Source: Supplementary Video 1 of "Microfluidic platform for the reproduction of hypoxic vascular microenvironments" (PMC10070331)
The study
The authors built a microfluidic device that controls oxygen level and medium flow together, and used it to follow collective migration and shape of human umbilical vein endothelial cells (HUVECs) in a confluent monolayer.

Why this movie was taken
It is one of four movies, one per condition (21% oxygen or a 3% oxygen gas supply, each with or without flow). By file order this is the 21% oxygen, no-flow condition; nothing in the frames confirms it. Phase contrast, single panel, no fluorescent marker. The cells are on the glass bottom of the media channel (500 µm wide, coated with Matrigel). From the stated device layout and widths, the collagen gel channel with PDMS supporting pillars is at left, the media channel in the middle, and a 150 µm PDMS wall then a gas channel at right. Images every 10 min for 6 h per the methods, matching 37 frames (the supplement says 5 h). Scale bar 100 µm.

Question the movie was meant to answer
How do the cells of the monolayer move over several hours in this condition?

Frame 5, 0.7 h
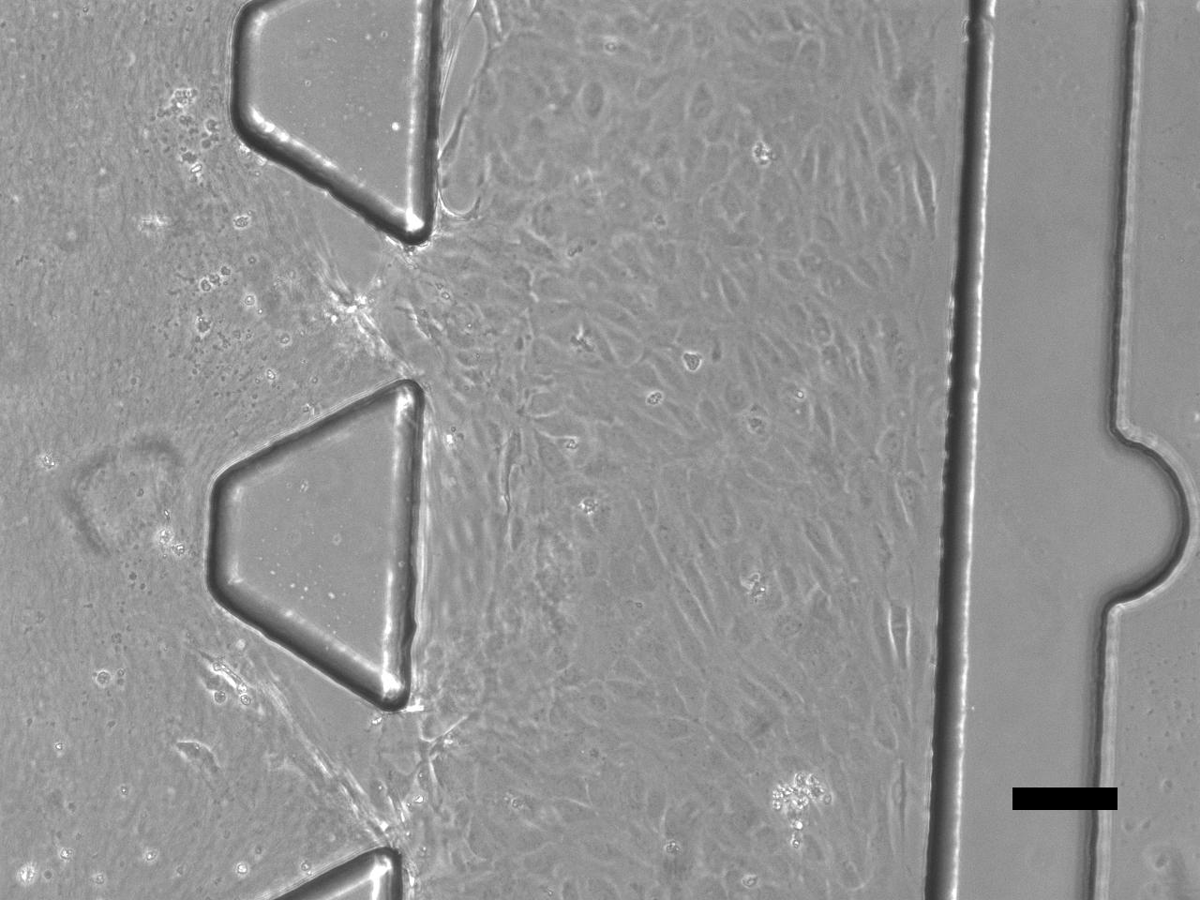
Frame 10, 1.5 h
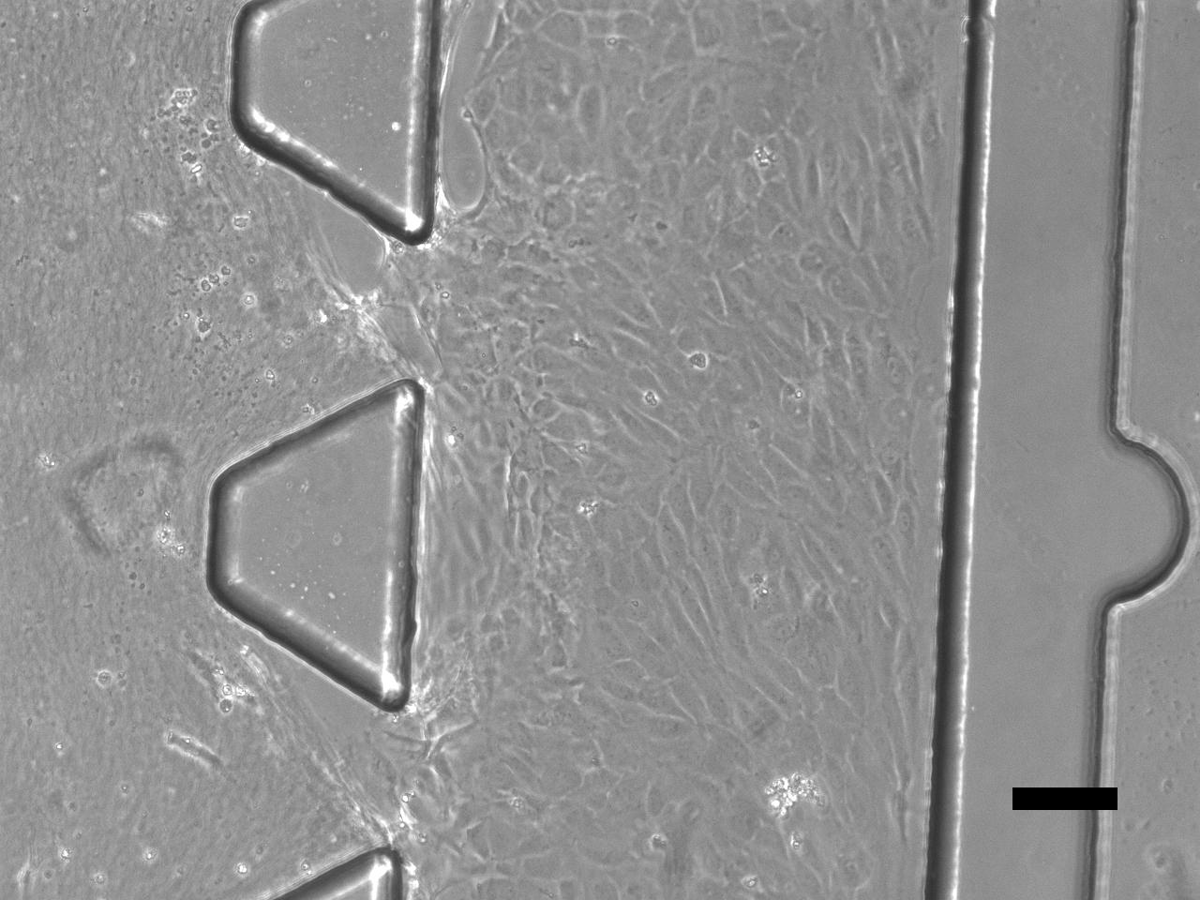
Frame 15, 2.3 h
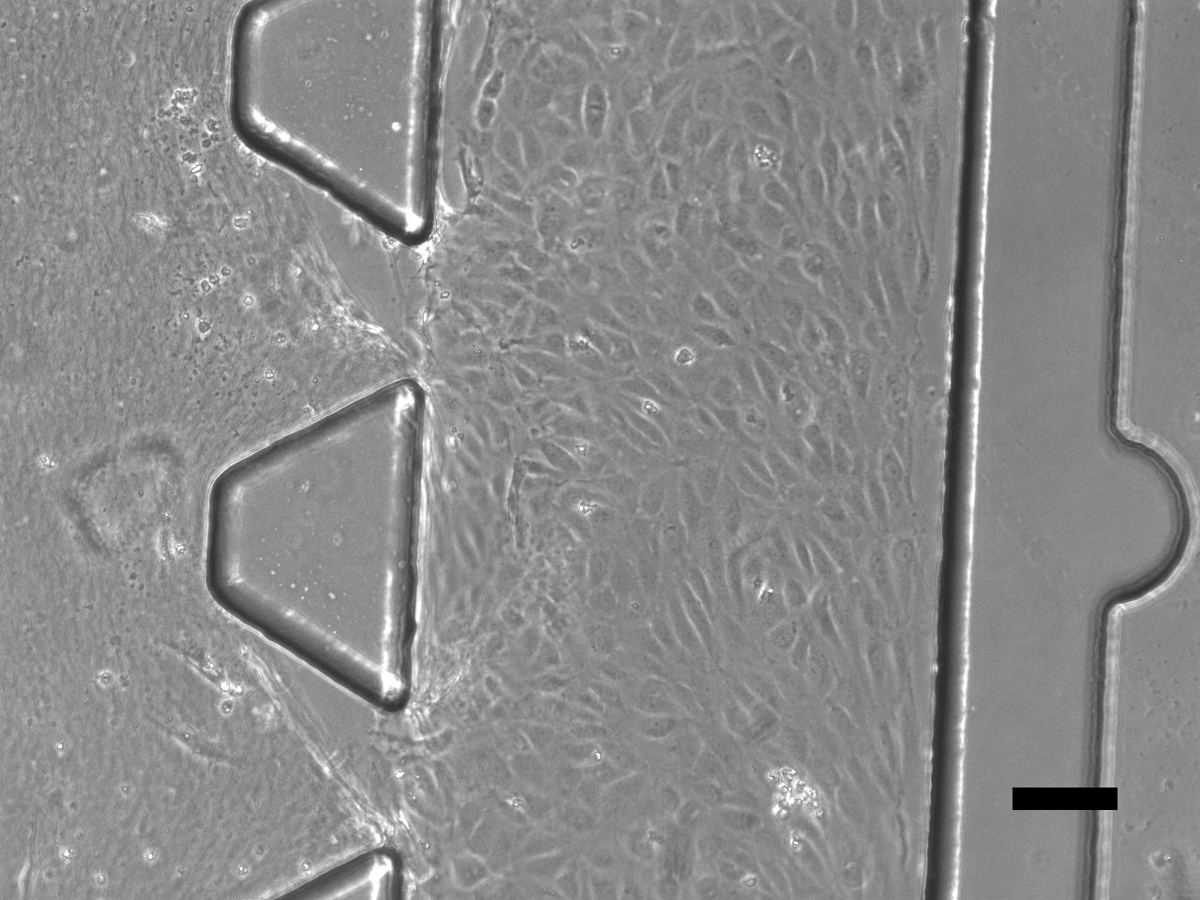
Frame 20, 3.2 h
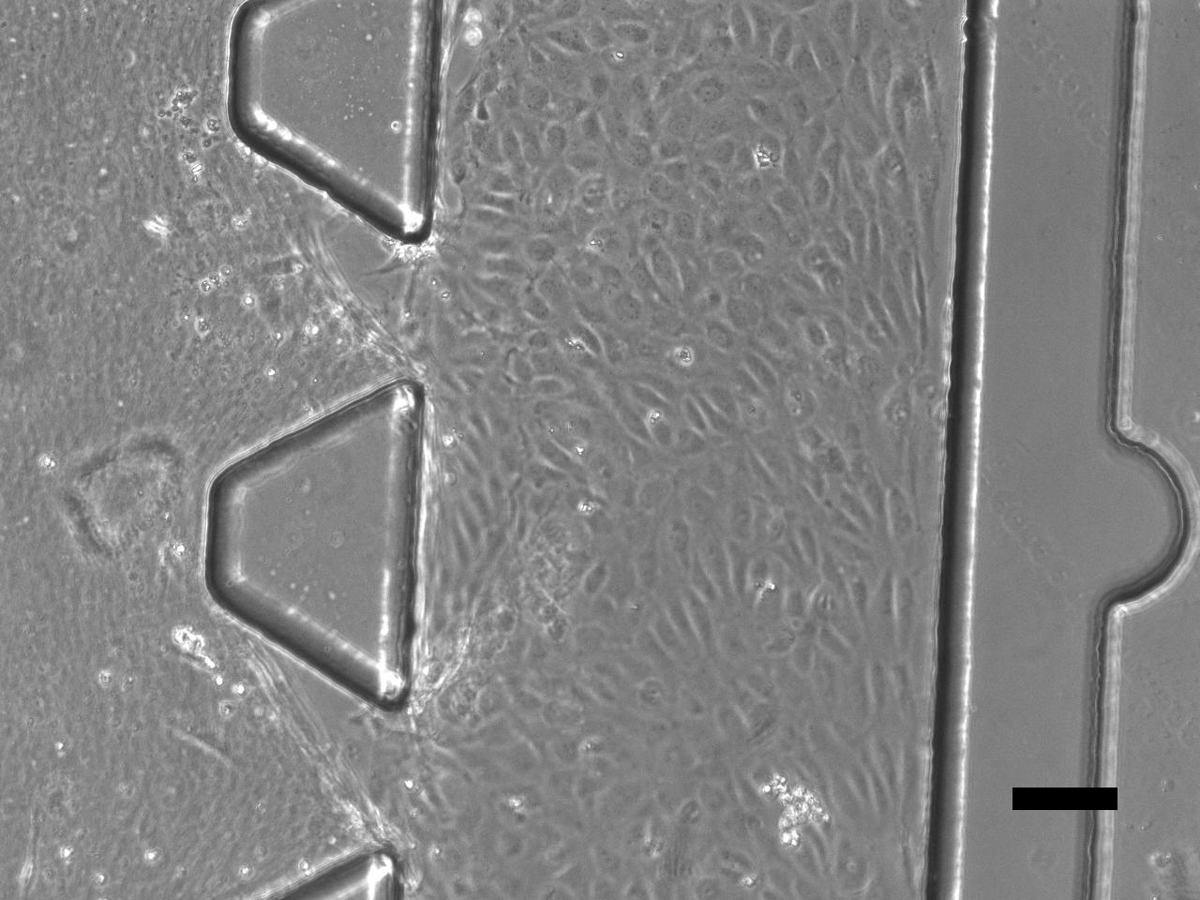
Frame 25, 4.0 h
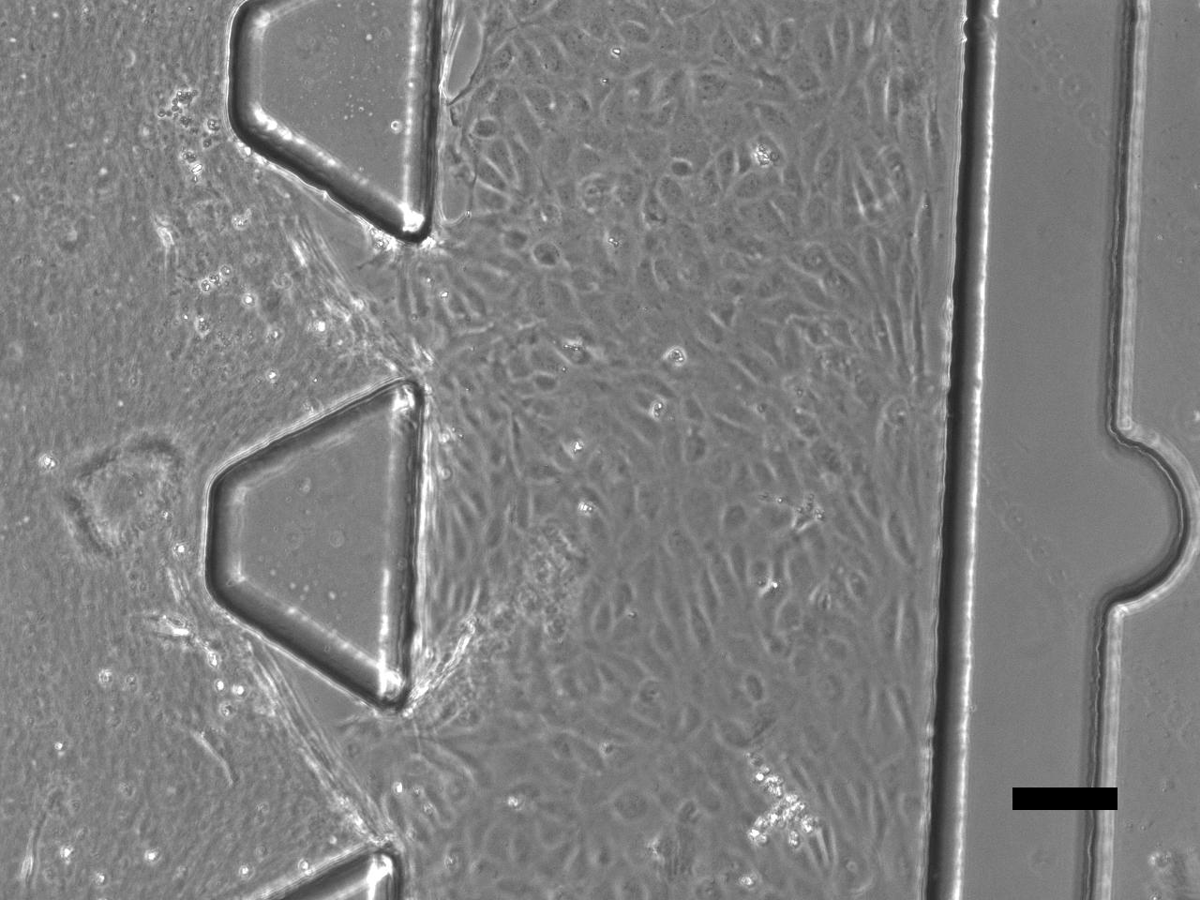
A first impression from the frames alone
A granular strip coarsens in the sheet, starting from a pillar corner. Seen: a patch of vesicle-like texture is faint early, clear from about 2.7 h and broad and coarse by 6.0 h, while neighbouring cells keep smooth outlines. It stays attached to the corner region. Inference: it could be vacuolated or stressed cells, piled-up or multilayered cells, or Matrigel gathered by traction at a place where stress concentrates. Its steady growth in one place argues against debris that landed once.

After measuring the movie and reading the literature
A grainy patch marks a slow cell zone
In one of four movies, a grainy patch beside one pillar corner in a sheet of human vessel-lining cells is already there in the first frames and measures as moving at less than half the sheet's speed, where the authors' own map also seems to show a slow spot; what the grains are is unknown.

What cannot be decided comes first: nothing here identifies the grains. That needs depth, membrane or vacuole staining, and labelled Matrigel. The test of steady growth is equivocal.

A grainy strip does run from the lower corner of the middle pillar into the sheet. Averaged frames show compact grain there while the surrounding cells blur into smooth outlines. Its far end is already grainy in the first frames, so it did not begin at the corner during recording. The grains do not coarsen; their half-width stays near 3.4-3.5 pixels. Much of the apparent sharpening is global, since dead PDMS and the whole sheet gain contrast, and strip-to-sheet contrast is equal at the start and end. Fixed-grain area rises 1.7-fold, but one control area rises 1.8-fold from a much smaller base, and a second measure gives 1.3-fold with a late fall. Widening is therefore plausible, not secure.

The firmer result is low measured speed. The strip reads 3.0-4.2 um/h against 8.2-8.8 for the sheet, and is slower than all 116 shifted placements in 3 of 3 intervals. The outline was hand-drawn, static grain can bias the method towards zero, and our sheet speed exceeds the paper's average. Slow zones without grain also exist. The paper's normoxia, no-flow map has a persistent slow patch at the same relative position in 3 of 3 panels. By eye this looks like the same field. The passages read call such regions random, so the link to visible grain is the only addition.

Granular or overlapped cells are the best-supported reading, because late frames show cell-sized rounded units filled with grain, though none were counted. A matrix clump remains possible: Matrigel coating was used, and pattern persistence neither proves nor excludes it. A corner-stress rule is not supported: none of the three other corners here, nor twelve corner boxes in three other movies, shows a comparable rise. Video 3 has a beaded line by a pillar, but it borders a sheet bridging off the wall and disappears.

Spreading multilayers in epithelium and endothelial vacuolation are known elsewhere. This is one patch in one field. Its use is practical: a visible local defect may lie inside the area from which migration speed is reported.

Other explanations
1) Matrigel clump or leaked collagen under or over the sheet (about 0.25). For: granular, present at the start, slow, beside the gel; Matrigel coating is in Methods. Against: grain pattern only partly kept over hours (early to late 0.34 in both patches; controls median 0.23, 90th percentile 0.35) and grain seems to lie in cell-like units. A dragged clump would also lose correlation, so not excluded.
2) Focus or illumination drift making a constant feature seem to grow (about 0.2 for the growth as a whole). For: grey level and PDMS contrast drift; strip/sheet ratio unchanged; one control area rises by the same ratio. Against: absolute area gain is several times larger than in controls, and placement rank improves. It cannot by itself explain the grain in frames 1-3 or the low speed.
3) Debris that landed once (about 0.05). Against: no arrival seen; grain present in frame 1.
PIV lock-in is a caution on all of these: static grain can pull a correlation speed to zero even if cells slide past.

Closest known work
Nearest: PMC10070331, the source (opened): it probably plots this slow spot. Left as new: only that the spot coincides with a visible granular strip.
PMC10908842 (opened by keyword): same kind of assay, ROI at the channel centre 'away from the side walls'; no granular strip in passages returned. PMC8475594 (opened by keyword): HUVEC PIV under oxygen; none in passages returned. PMC13768340 (opened by keyword): MDCK multilayers nucleate and grow at their boundary, shown with 3D imaging; different tissue. PMC5342458 (opened by keyword): review of vacuolization, including endothelial cells in capillary formation; different setting. PMC7307772 (abstract only): endothelial vacuoles in lumen formation.

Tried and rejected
Coarsening by autocorrelation half-width: no change. Raw contrast growth: shared with PDMS and sheet, ratio flat. Widening: 1.7x by one measure, 1.3x with a late fall by another, and 1.8x in one control. Fixed-imprint test: ambiguous. Static fraction: far patch rises 0.55, 0.67, 0.80, passing the sheet 95th percentile only late; near patch 0.62, 0.45, 0.55 stays below it. Corner rule: not supported. Video 4 mid-sheet speckle: small cells around debris, not a match. Slow zones without grain also occur elsewhere in our PIV map and in Fig. 4a, so slowness alone is not specific. PIV limits: integer-pixel shifts, search limited to 12 px, likely errors at the right wall, scale 0.917 um/px assumed.

